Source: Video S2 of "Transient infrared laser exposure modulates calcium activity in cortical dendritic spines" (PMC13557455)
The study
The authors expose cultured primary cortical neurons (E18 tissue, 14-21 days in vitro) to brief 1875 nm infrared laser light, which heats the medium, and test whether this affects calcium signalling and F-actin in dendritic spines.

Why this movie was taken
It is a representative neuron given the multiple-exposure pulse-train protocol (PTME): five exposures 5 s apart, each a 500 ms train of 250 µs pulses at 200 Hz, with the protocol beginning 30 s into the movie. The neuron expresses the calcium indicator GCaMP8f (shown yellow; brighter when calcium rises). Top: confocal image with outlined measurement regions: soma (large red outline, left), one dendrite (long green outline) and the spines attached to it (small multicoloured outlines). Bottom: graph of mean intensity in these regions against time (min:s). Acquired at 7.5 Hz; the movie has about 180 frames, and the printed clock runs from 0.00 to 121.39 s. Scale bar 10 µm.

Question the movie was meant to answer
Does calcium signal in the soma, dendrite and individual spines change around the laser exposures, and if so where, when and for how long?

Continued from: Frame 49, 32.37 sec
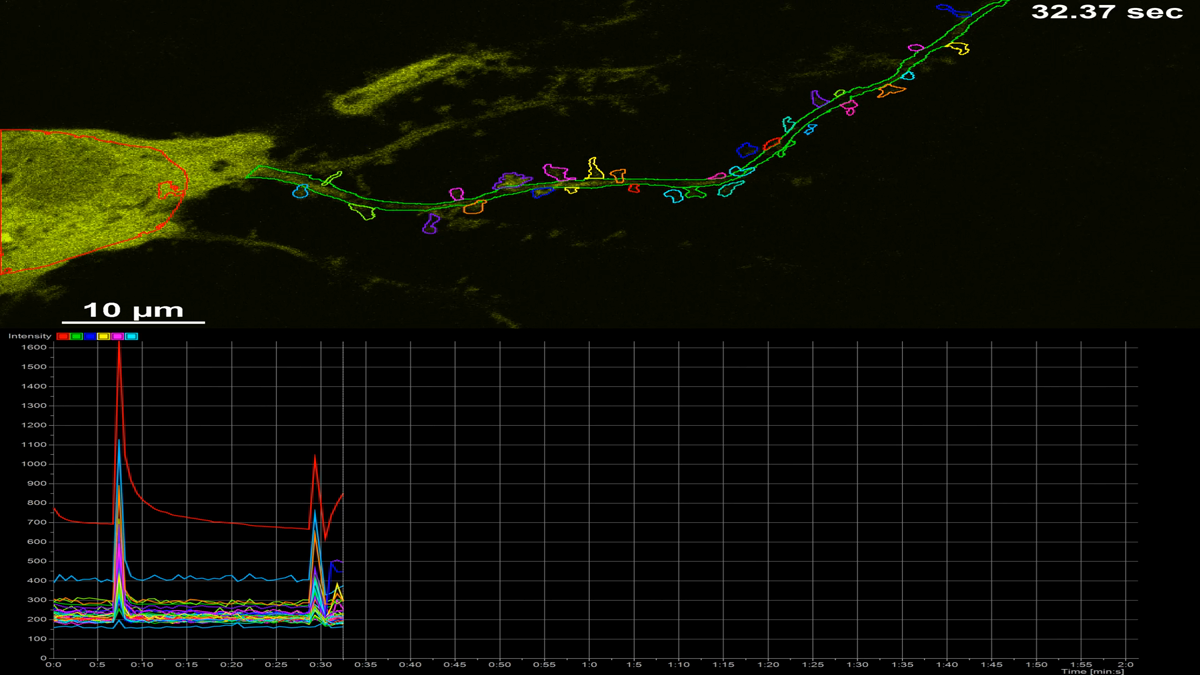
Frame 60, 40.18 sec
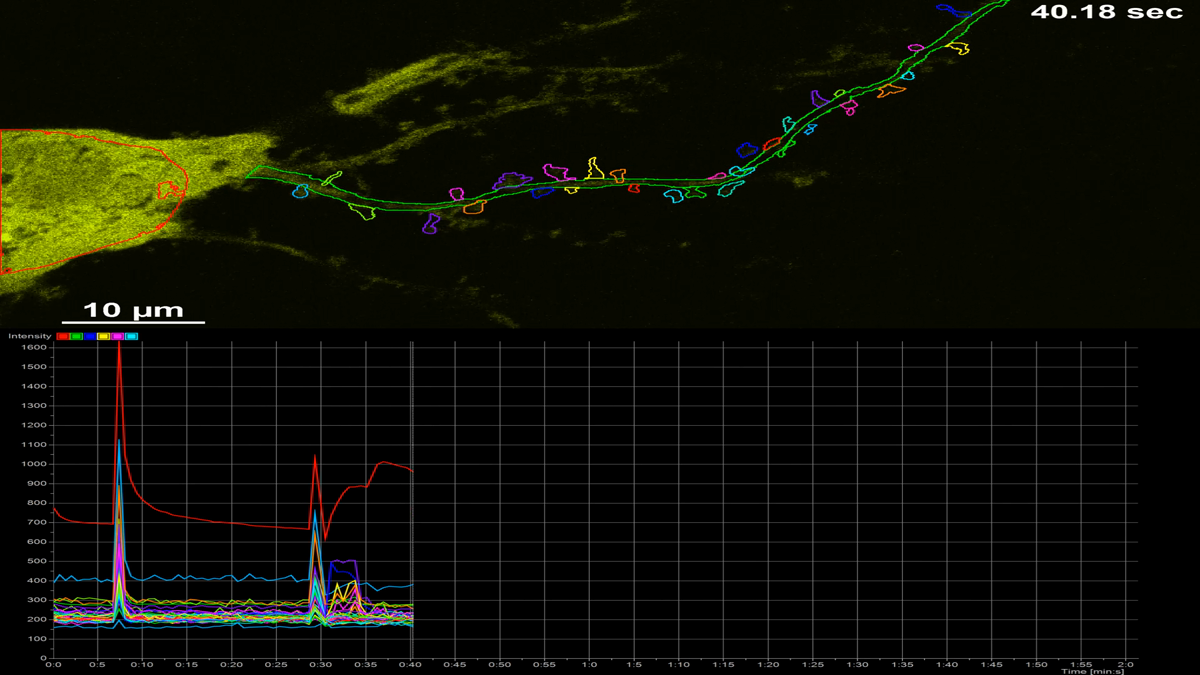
The soma takes on calcium signal in a second step that coincides with the second exposure, while the measured dendrite does not follow. Its first climb levels off near 885 from about 33 to 35 s. The clock then skips again, from 35.03 to 36.20 s, and across that skip the soma rises to about 990 and then 1010, easing to about 965. The thick dendrite remains hollow and cut off as in baseline, and returns near rest, which favours further somatic calcium entry or ER release. The nucleus brightens proportionally more than the cytoplasm in this step, though, so calcium reaching the nucleus or a slight shift of the section through it could contribute.

The mid-dendrite spine regions fall back by about 34.4 s, after some 3 s, with the anatomy unchanged, supporting local calcium. The brightest spine region settles near 370.

A thin process above the proximal dendrite starts to brighten near 36.9 s, peaks at 38.2-38.9 s and fades by about 40 s; a distant process flares at 38.2 s too. The soma shows no rise, so these are probably local events.

No dip appears, perhaps because the displacement fell between samples.

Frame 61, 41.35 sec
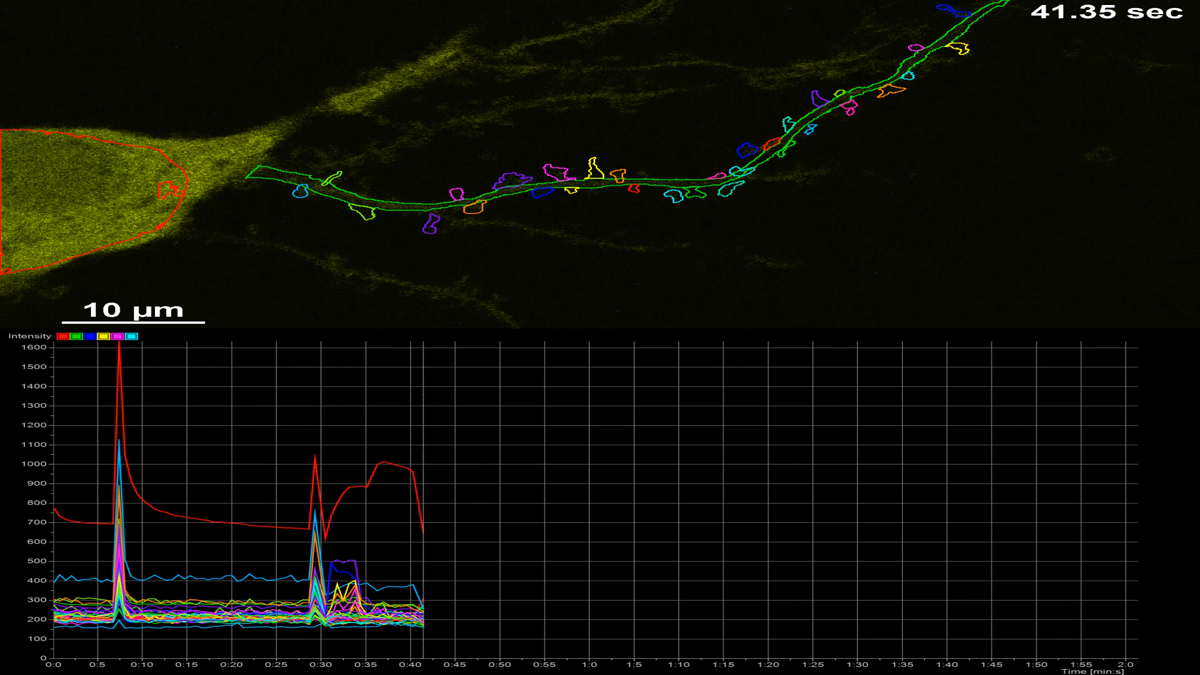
The neuron is briefly displaced from its resting optical section around the third exposure, so its GCaMP8f signal falls everywhere at once. The clock skips from 40.18 to 41.35 s, and across that skip the soma drops from about 965 to 645. The thick dendrite reconnects to the soma and its hollow core fills in, as at 30.4 s; the dark organelles blur and a broad dim nucleus stands out. Dimming is similar throughout, about 40% in the soma and 33-37% in the unmeasured processes, and the brightest spine region falls from about 370 to 260.

Calcium clearance would hardly lower large and small compartments by the same fraction while changing the anatomy. Thermal lensing or a brief movement of the cell is therefore the likelier cause, with heat dimming the indicator as a possible addition. The earlier plateau was recorded with the thick dendrite in its resting appearance, so this drop does not show that the plateau was a focus effect.

No calcium rise is visible in the measured dendrite or spines, though a moderate one could be hidden by the displacement.

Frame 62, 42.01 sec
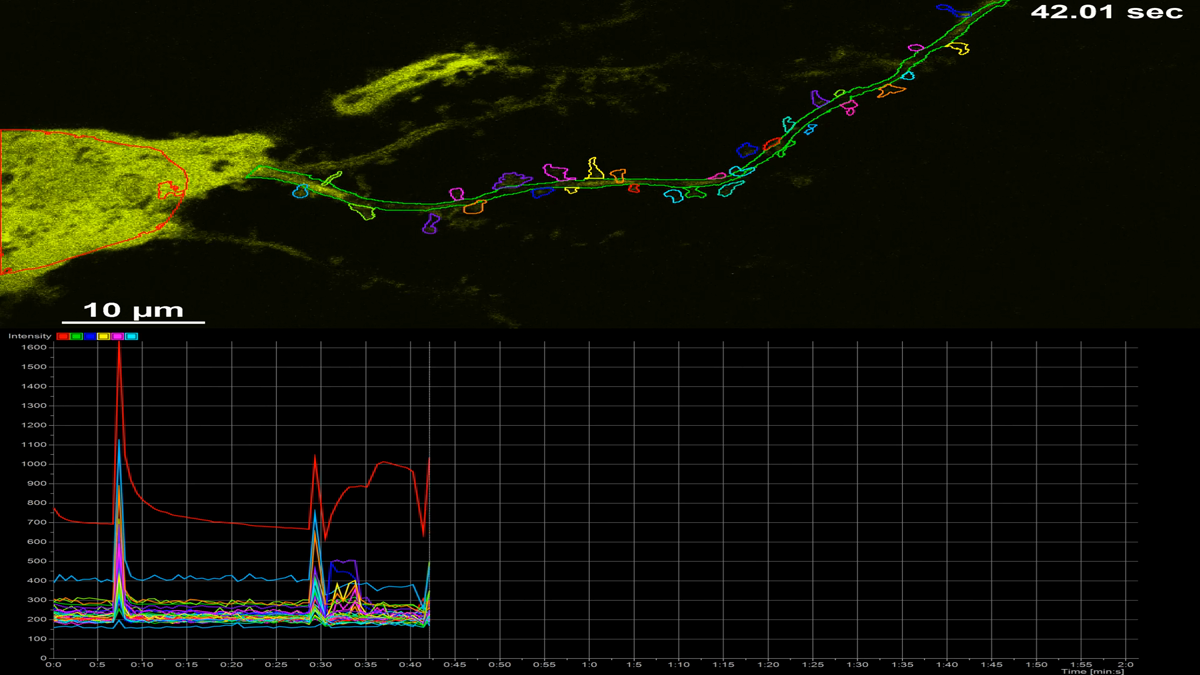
The neuron returns to its resting optical section, and its soma and some of its dendrites carry extra calcium. In one 0.66 s step after the third exposure, somatic GCaMP8f jumps from about 645 to 1040. The thick dendrite is cut off and hollow again, as in baseline, so most of the jump is recovered focus. The soma ends about 8% above its roughly 965 before the dip, a smaller step than after the first two exposures; the section through the nucleus may also have moved slightly.

The thick dendrite is about 60% brighter than before the dip, the proximal measured dendrite lights up after staying faint through the plateau, and at least one spine region reaches about 500. Yet only about a fifth of the visible neurite area brightens, compared with nearly all of it in the first burst and about 80% in the second, and many thin processes stay dim. This is therefore regional calcium entry or store release in some branches, perhaps with a few spikes, rather than another clear cell-wide burst.

Its timing right after the exposure suggests a laser link, but one event cannot prove it.

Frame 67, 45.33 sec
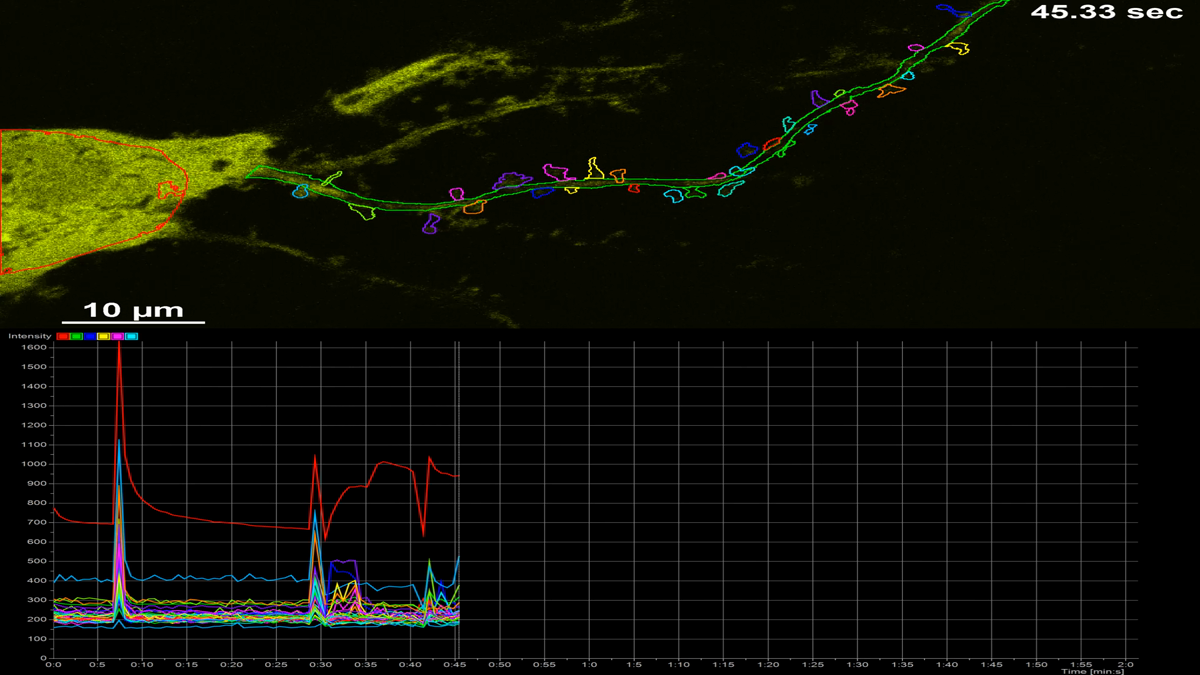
The neuron clears part of its latest calcium rise while separate branches begin to signal at different moments. The proximal dendrite and most spines dim toward baseline within about 0.7-1.3 s with the anatomy unchanged, so calcium rather than focus probably drove their signal. Somatic GCaMP8f slips from 1040 to 970 and then 940, still far above its pre-exposure 667 in the resting optical section, which fits calcium remaining raised.

The thick dendrite flares again at 44.0 s and fades over the next samples. The thinner process below it brightens near its base at 43.3 s and farther out at 44.0-44.7 s, then fades at 45.3 s. Without a somatic rise, these are probably local synaptic or store-release events, perhaps travelling along the thinner process. Such flares were almost absent before the first exposure.

At 45.33 s the brightest spine region jumps from about 375 to 520 together with the dendrite beside it, and another region reaches about 370. The clock has not skipped since the third exposure, so the fourth train has probably not yet arrived, and this looks like local activity rather than a direct response to it.

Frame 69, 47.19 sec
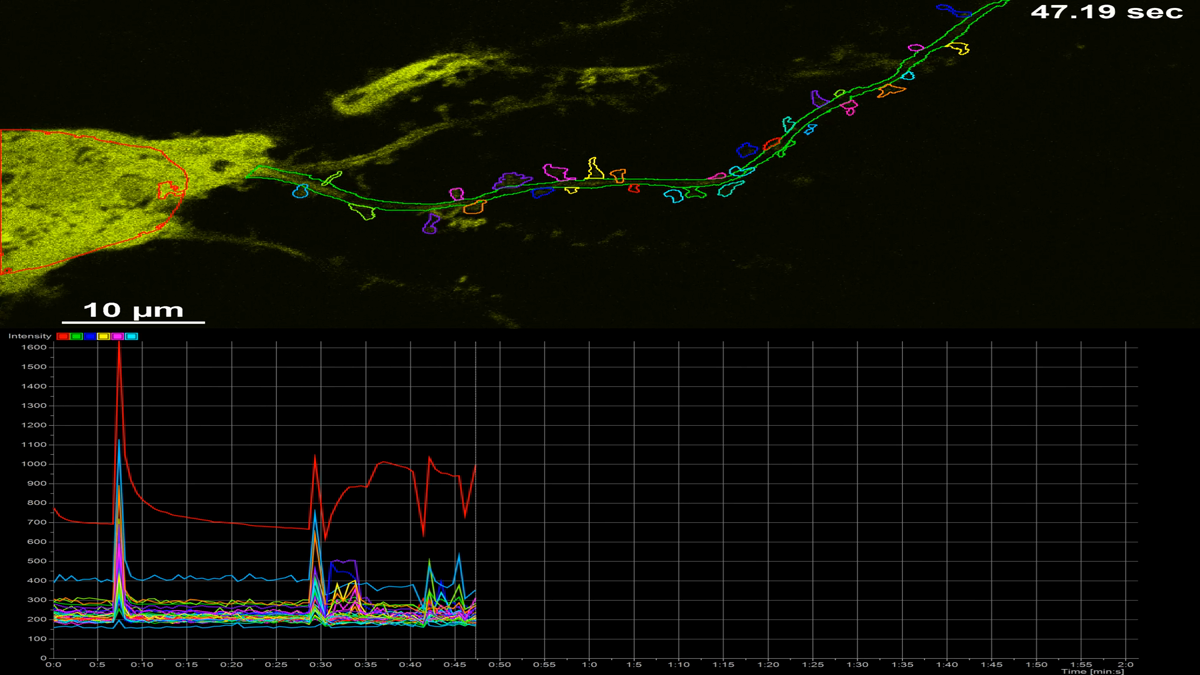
The neuron is displaced and restored again around the fourth exposure, then shows more regional calcium signalling. At 46.0 s somatic GCaMP8f falls from about 940 to 730 as the thick dendrite reconnects faintly at its base and the thin processes dim too. The clock then skips to 47.19 s, where the soma is back near 1000 and the thick dendrite is hollow and cut off again, its resting appearance. A partial dip just before the skip suggests that this sample already includes part of the laser exposure.

The brief displacements around the first, third and fourth exposures are probably thermal lensing or a short movement of the cell. The second exposure may have escaped sampling. The soma's step above its earlier 940 is again small, so each later train appears to add less calcium than the one before.

After the skip, a distal thin process, the thinner process above the dendrite and a cluster below mid-dendrite brighten together, covering about a quarter of the visible neurite area. This is wider than single-spine events but far from cell-wide. The brightest spine region drops from 520 to about 350, so its own rise was brief.

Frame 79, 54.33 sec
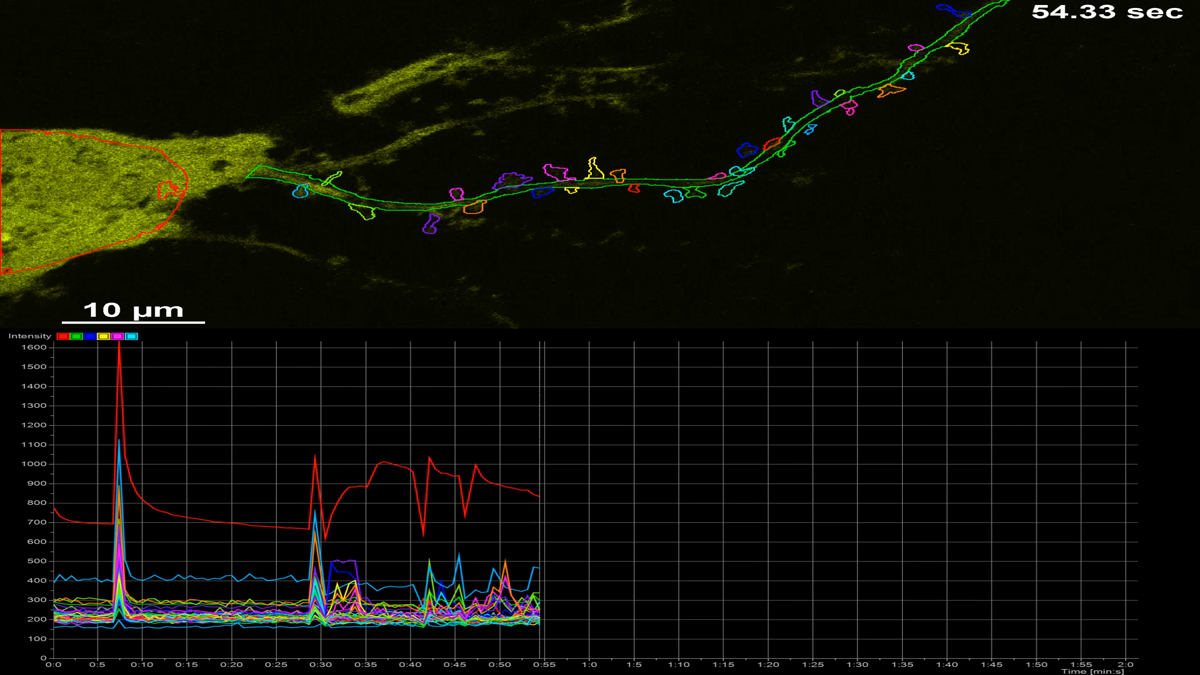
The neuron clears calcium from its soma while individual spines and neurites signal separately. Somatic GCaMP8f falls from about 1000 to 900 within roughly 2 s, then drifts to 835, with the thick dendrite in its resting appearance. That fast-then-slow decline resembles the first burst's tail and fits real somatic calcium, although the nucleus stands out less than before, so a slow shift of the section through the cell body may contribute.

The clock skips about 0.5 s five times, most recently between 51.17 and 52.34 s. Their average spacing of about 5.5 s matches 5 s pauses plus 0.5 s trains, so the last train probably ended near 52 s. Across this fifth skip the soma neither dips nor steps, staying near 870.

The process below the soma flares at 47.9-48.5 s and again at 50.5-51.2 s. A cluster beside the mid-dendrite stays bright at 49-50.5 s as one spine region peaks near 500. The thick dendrite brightens at 51-52 s, and the brightest spine region reaches about 460-470 near 49 and 54 s. Such scattered timing suggests local synaptic input or store release that outlasts individual trains.

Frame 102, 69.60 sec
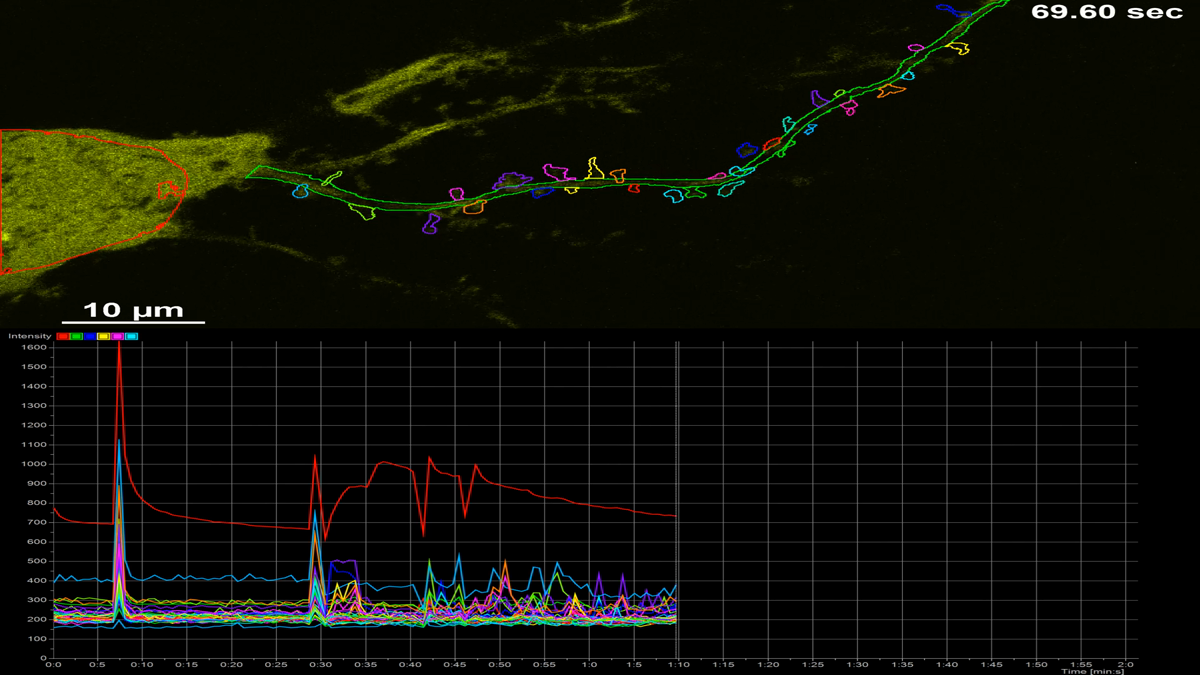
The neuron keeps producing small, separate calcium events in its spines and processes after the last train, probably near 52 s, while its soma quietly declines. The brightest spine region peaks near 490 at about 56 s, another reaches about 440 soon after, and a third rises to about 430 near both 61 and 64 s. A stretch of mid-dendrite flares at 58.3 s and a faint process below the dendrite at 66.9 s. The soma follows none of these, slipping smoothly from about 835 to 735, so they are not cell-wide bursts.

Such isolated events were almost absent during baseline but now number about five per sample across the visible processes. They outlast the last train by over 15 s, probably longer than the heat itself, so spontaneous glutamate release, network input or local store release may be enhanced. The neurites show the same section as in baseline, so a focus change does not easily explain them.

The somatic fall fits slow calcium clearance, perhaps with bleaching. The cell body's section has drifted, however: the dim nucleus fades and dark organelles appear where it lay, so 735 cannot be compared directly with the resting 667.

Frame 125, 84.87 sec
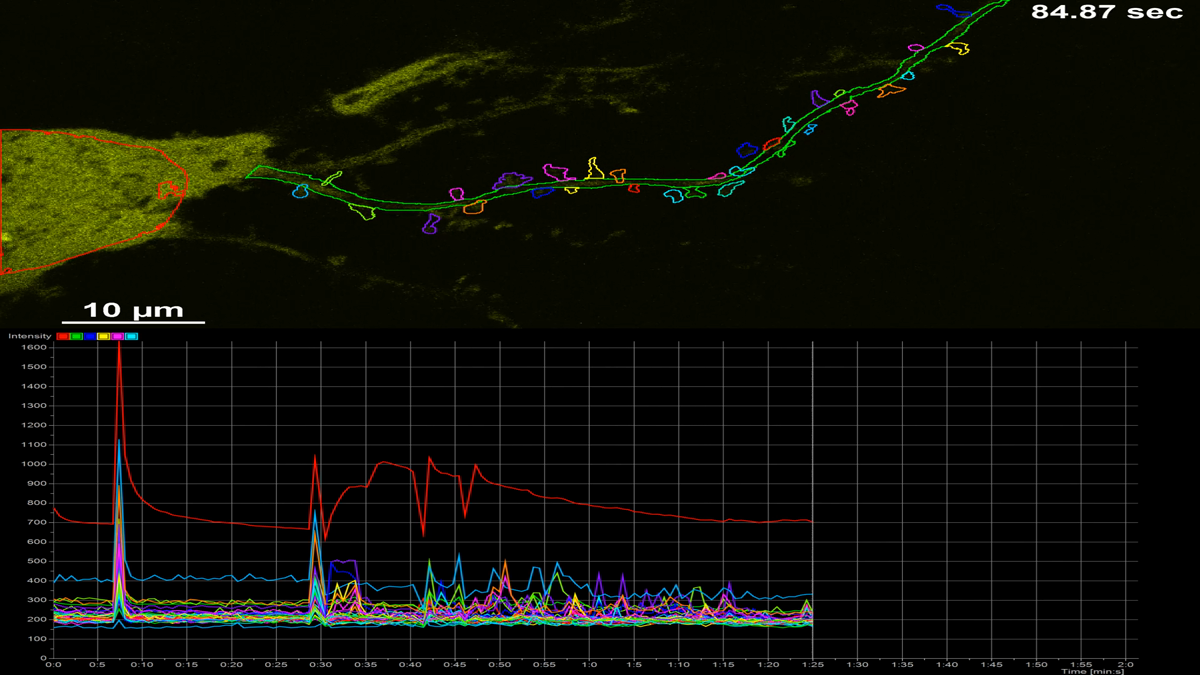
The neuron's soma nears the end of its slow decline while local events become fewer. Somatic GCaMP8f slips from about 735 to 715 by roughly 75 s, then holds near 700-710 for the last several seconds. The preceding decline probably reflects calcium clearance approaching balance with influx. The cytoplasm still dims slightly while the former nuclear area does not, however, so part of this plateau comes from the changing section through the cell body.

The measured spines signal briefly at first, one region reaching about 370 near 72 s and another about 360 near 75.5 s. From about 77 s they are mostly quiet. The unmeasured processes are not: a distant process flares at 76.9-77.6 s, the one beyond the thick dendrite at about 81 s, and three separate sites at 83.5 s. About three such events appear per sample, fewer than the four to six during and soon after the trains but far above baseline. Local synaptic or store activity is therefore fading gradually rather than stopping.

The brightest spine region rests near 320, below its original 400. The unmeasured processes have also lost roughly a fifth, so bleaching or slow focus drift probably explains this.

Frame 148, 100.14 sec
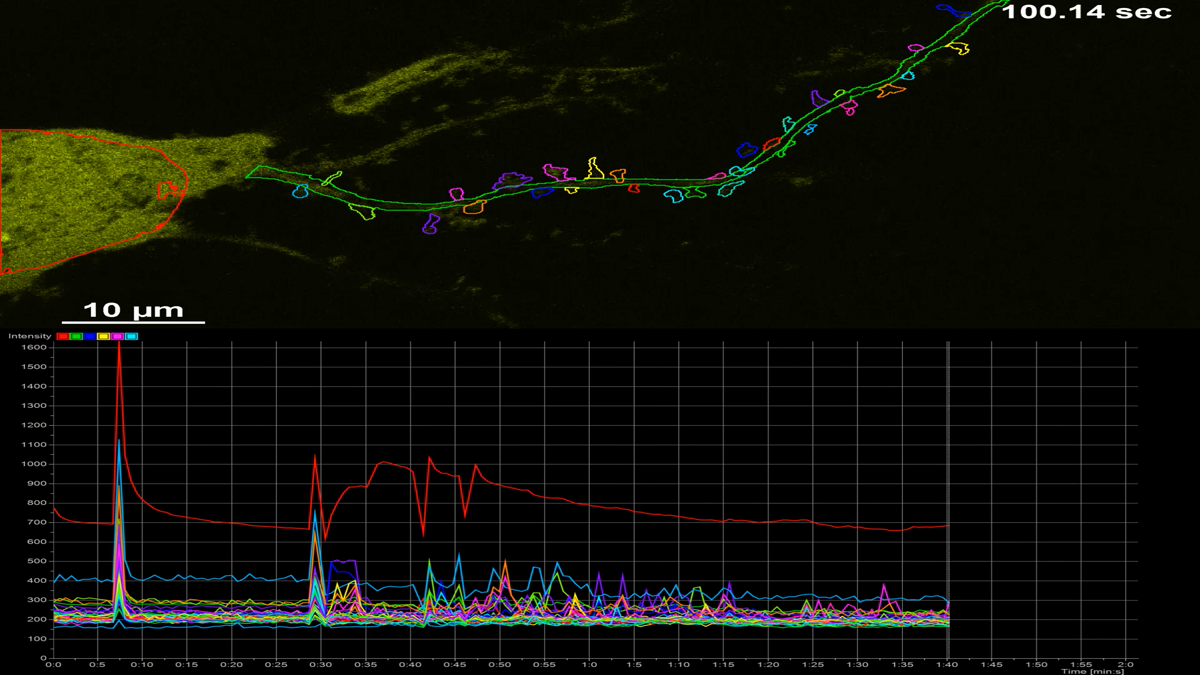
The neuron's soma loses a little more signal and then partly regains it, while local calcium events continue at a lower rate. Somatic GCaMP8f falls from about 705 to 665 by roughly 92-95 s, then rises slowly to about 685. The recovery is confined to the area where the nucleus used to be visible; the surrounding cytoplasm stays near 77-79 on the image scale, below its pre-exposure 87. A slow drift of the optical section away from the nucleus therefore explains this better than a cell-wide calcium change. The soma's return near its pre-exposure 667 combines a dimmer cytoplasm with a brighter former nuclear area, and cannot be read as exact calcium recovery.

The measured spines show only small rises, to about 290, near 86-87 s, then one region reaches about 375 at 92.8 s and falls back within about a sample. A thin process above the measured dendrite brightens at the same moment, while the soma does not, which fits local synaptic input or store release rather than a cell-wide burst. Events average about two per sample over these seconds, a third of the peak rate but still far above baseline, over 40 s after the last train.

